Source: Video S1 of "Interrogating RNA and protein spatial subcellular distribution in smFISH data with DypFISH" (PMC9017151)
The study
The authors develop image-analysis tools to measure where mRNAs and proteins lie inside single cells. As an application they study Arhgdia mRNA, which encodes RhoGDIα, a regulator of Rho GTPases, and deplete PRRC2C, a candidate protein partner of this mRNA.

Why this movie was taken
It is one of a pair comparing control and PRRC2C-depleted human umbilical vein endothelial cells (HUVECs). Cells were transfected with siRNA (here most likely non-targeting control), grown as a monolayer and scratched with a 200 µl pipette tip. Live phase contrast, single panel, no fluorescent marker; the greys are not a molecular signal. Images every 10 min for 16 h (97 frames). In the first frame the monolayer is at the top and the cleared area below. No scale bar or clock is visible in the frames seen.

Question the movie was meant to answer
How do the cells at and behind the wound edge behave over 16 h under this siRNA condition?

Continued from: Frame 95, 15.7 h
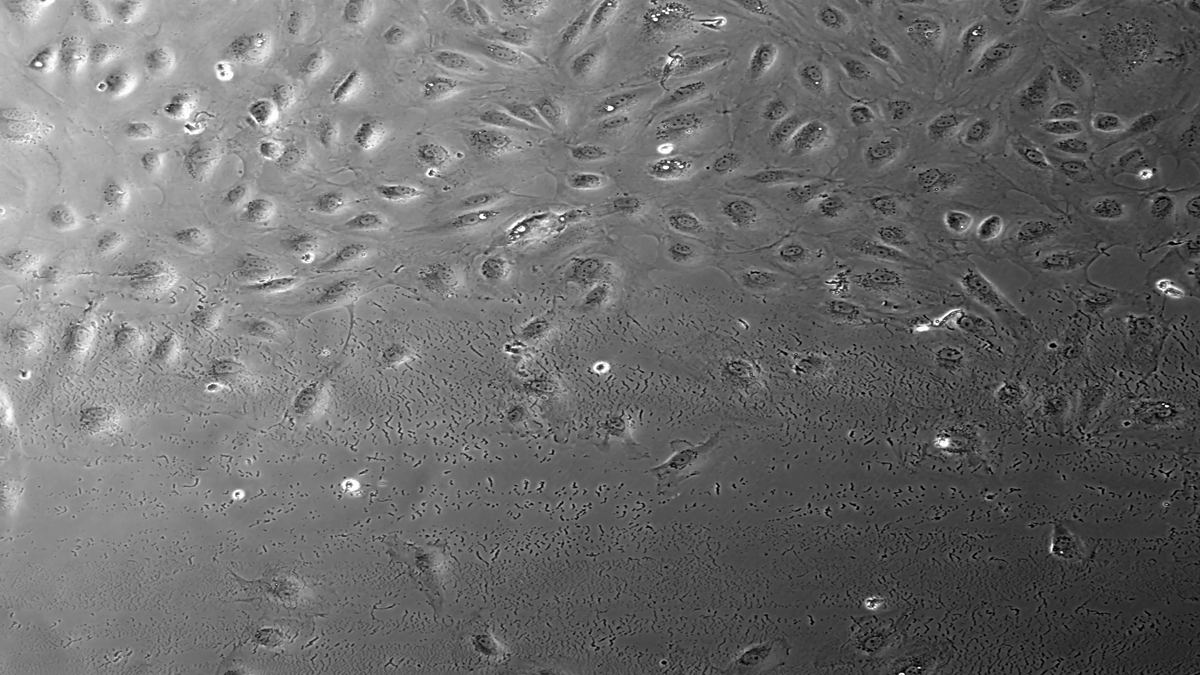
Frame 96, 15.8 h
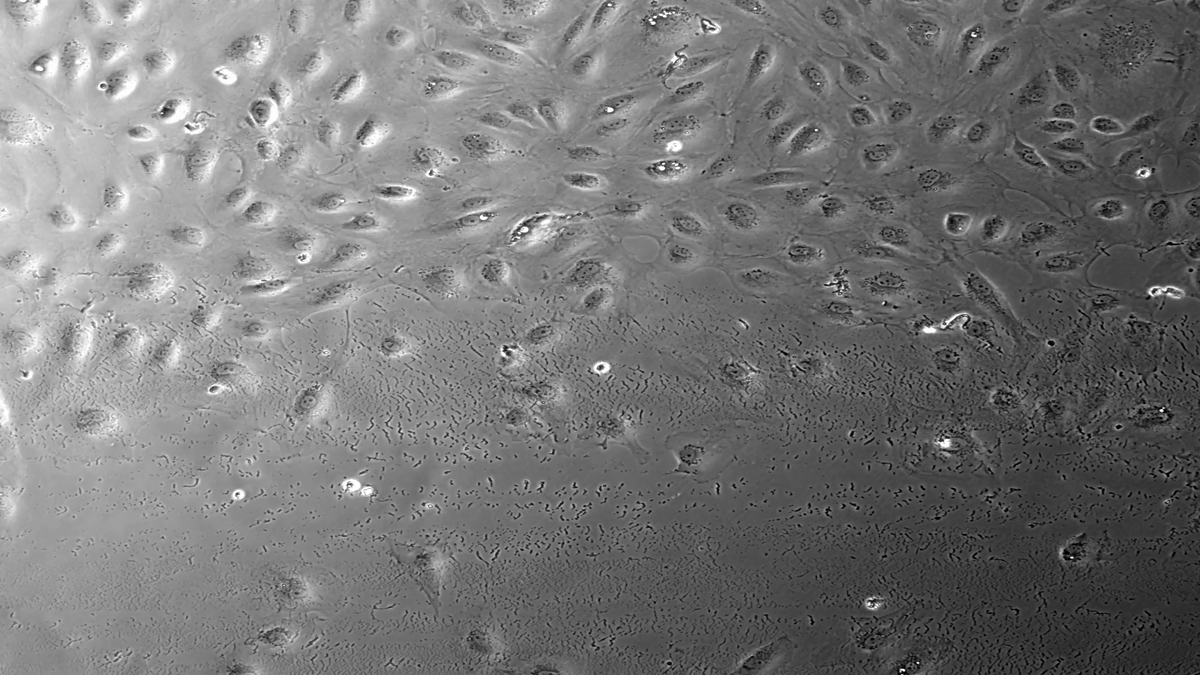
The endothelial front spends these 10 minutes respreading rather than travelling. At the far end, the front cell carrying the bright particle it picked up from the substrate extends a broad, thin lamella toward the gap while its nucleus stays put, probably Rac-driven actin growth ahead of new adhesion and body translocation. A cell behind it edges forward slightly along its tapered process, keeping its polarity. Nearer the middle, the leader that had been travelling obliquely loses its spindle shape and spreads into a wide, faint skirt, so its direction is again uncommitted.

Cells across the gap also reshape. The isolated one that entered from the side near the far end draws in its pointed process and rounds up, shifting mainly sideways along the wound, consistent with actomyosin contraction outcompeting weak adhesions. Another loses its side processes, while a third narrows into an oblique spindle.

The forward row at the other end holds its ground. Within the sheet, one of the paired round cells flattens; this alone cannot distinguish respreading after mitosis from relaxation after contraction. The gap remains open.

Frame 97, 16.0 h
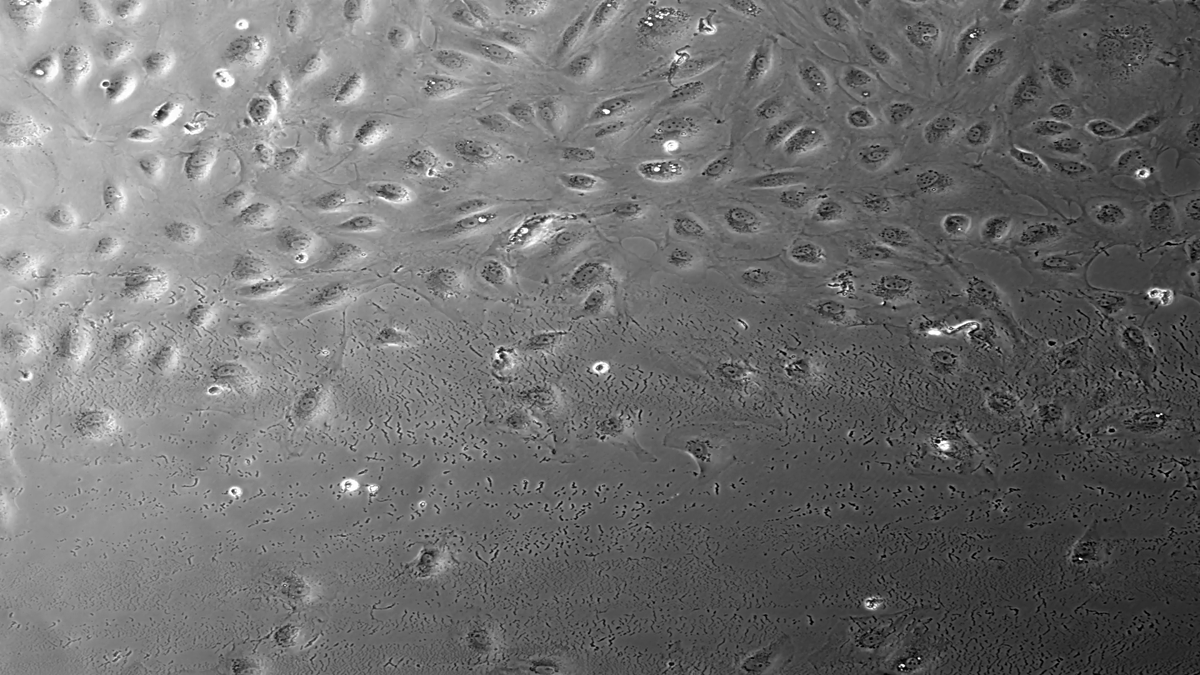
The endothelial front ends the movie still reshaping, with the wound open and little travel in these last 10 minutes. At the far end, a broad granular cell behind the leaders narrows, moves its nucleus slightly forward and sends a tapered process into the gap, while a spindle-shaped neighbour shortens and widens. The particle-carrying cell keeps its lamella, but its nucleus barely advances. Nearer the middle, the uncommitted leader stretches its skirt into a wide, concave-edged sheet, probably membrane under tension between adhesions.

Across the gap, the isolated cell that had rounded regrows a pointed process into the gap, so its withdrawal was reversible. Another there collapses from a triangle into a compact body, and the oblique spindle shortens.

The forward row opposite holds its ground. Over 16 h, motility has been plentiful but weakly coordinated: probable Rac-driven protrusion and actomyosin contraction cycle in single cells, and shared advance came late and locally. Even so, cover of the scored substrate nearest the old margin rose almost steadily after about 6 h, to roughly 55%. Any PRRC2C effect needs the paired condition with known labels.

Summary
Endothelial cells facing a wound extend lamellipodia, form new integrin adhesions, and pull their bodies forward by actomyosin contraction. Contraction at a leader's rear can pull on the cells behind through VE-cadherin junctions [PMC8110786]. Those molecular steps come from other work; phase contrast shows only shape and movement.

For about 5 h the HUVEC sheet rearranged more than it advanced: edge cells compacted and respread, and many nuclei lay along the wound. The first cell to leave the edge, at the far end, pulled clear at about 4–5 h; it and its follower crossed onto the scored substrate by 8 h and both later migrated out of view. By 9.8–10.8 h several separate places were engaged, and cells appeared from the opposing margin. Leaders then cycled between protrusion, compaction and turning, often with little net travel. From 13.8 h, a row of neighbours at the end opposite the far end advanced together. Judged by loss of the substrate's fine texture, cells (plus a few particles) covered about 3% of the near half of the visible scored substrate at 5.5 h, 15% at 8.0 h, 28% at 10.8 h, 39% at 13.3 h and 55% at 16.0 h. Cover therefore grew almost steadily despite the cycling. By 16.0 h the foremost cells were several nuclear lengths beyond the old margin, and the gap remained open. In pulmonary artery endothelium, by contrast, closure was fastest in the first hours and slow but steady from 6 h [PMC8064576].

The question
The movie answers this partly. Edge cells enter the wound late, unevenly and mostly as individuals; compare 0.0 and 6.3 h with 9.8 and 13.3 h. Their processes often retract, so motility exceeds forward progress. Cells behind the edge shift, reorient, contract transiently and partly follow. The sheet stays largely continuous apart from local openings, and shared advance is clearest at 13.8–15.7 h.

The companion movie fills faster by the same measure: about 69% of the comparable visible substrate against 35% here at 16 h. Which movie is the control is not certain, its margin is more oblique, and each is one field, so this is not evidence of a PRRC2C effect in either direction. The movie cannot show whether Arhgdia mRNA or RhoGDIα changes, or which GTPases act. Labelled conditions and replicate wounds are needed.

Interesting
1. Openings form behind advancing cells. The central one widens from 9.8 h and by about 11.5 h is a bay of bare substrate continuous with the wound; a smooth, curved one opens behind the far-end front from about 13.5 h and is still wide at 16.0 h. Traction may exceed junctional strength or the cells' ability to spread. I am confident of the openings, less of the cause. Test with VE-cadherin imaging, traction microscopy and mild myosin inhibition.

2. Leaders on residue-marked substrate repeatedly lose their protrusions (12.8, 14.2 and 15.2 h). Scratching may have removed matrix, weakening adhesion, or polarity may be intrinsically unstable. Confidence in the cycling is high, in the cause low. Compare scratches with removable barriers on intact or recoated fibronectin, while imaging paxillin and Rac/RhoA sensors.

3. A far-end leader picks up a bright particle that had lain still on the substrate for hours: it shifts from about 12.2 h, is drawn back with the cell by 14.2 h and travels sideways with it to 16.0 h. It may be sticking to the surface or being engulfed, perhaps as dead-cell debris. The joint movement is clear; uptake is a guess. Test with labelled debris, a membrane dye and a phosphatidylserine or acidification probe.

4. A very broad, granular cell, probably the same one, remains deep in the sheet near the far end from the first frame to 16.0 h, drifting sideways but scarcely joining the advance. It could be senescent or polyploid. Its size is clear; its state is a guess. Test by staining for senescence-associated β-galactosidase, p21 and DNA content after tracking.

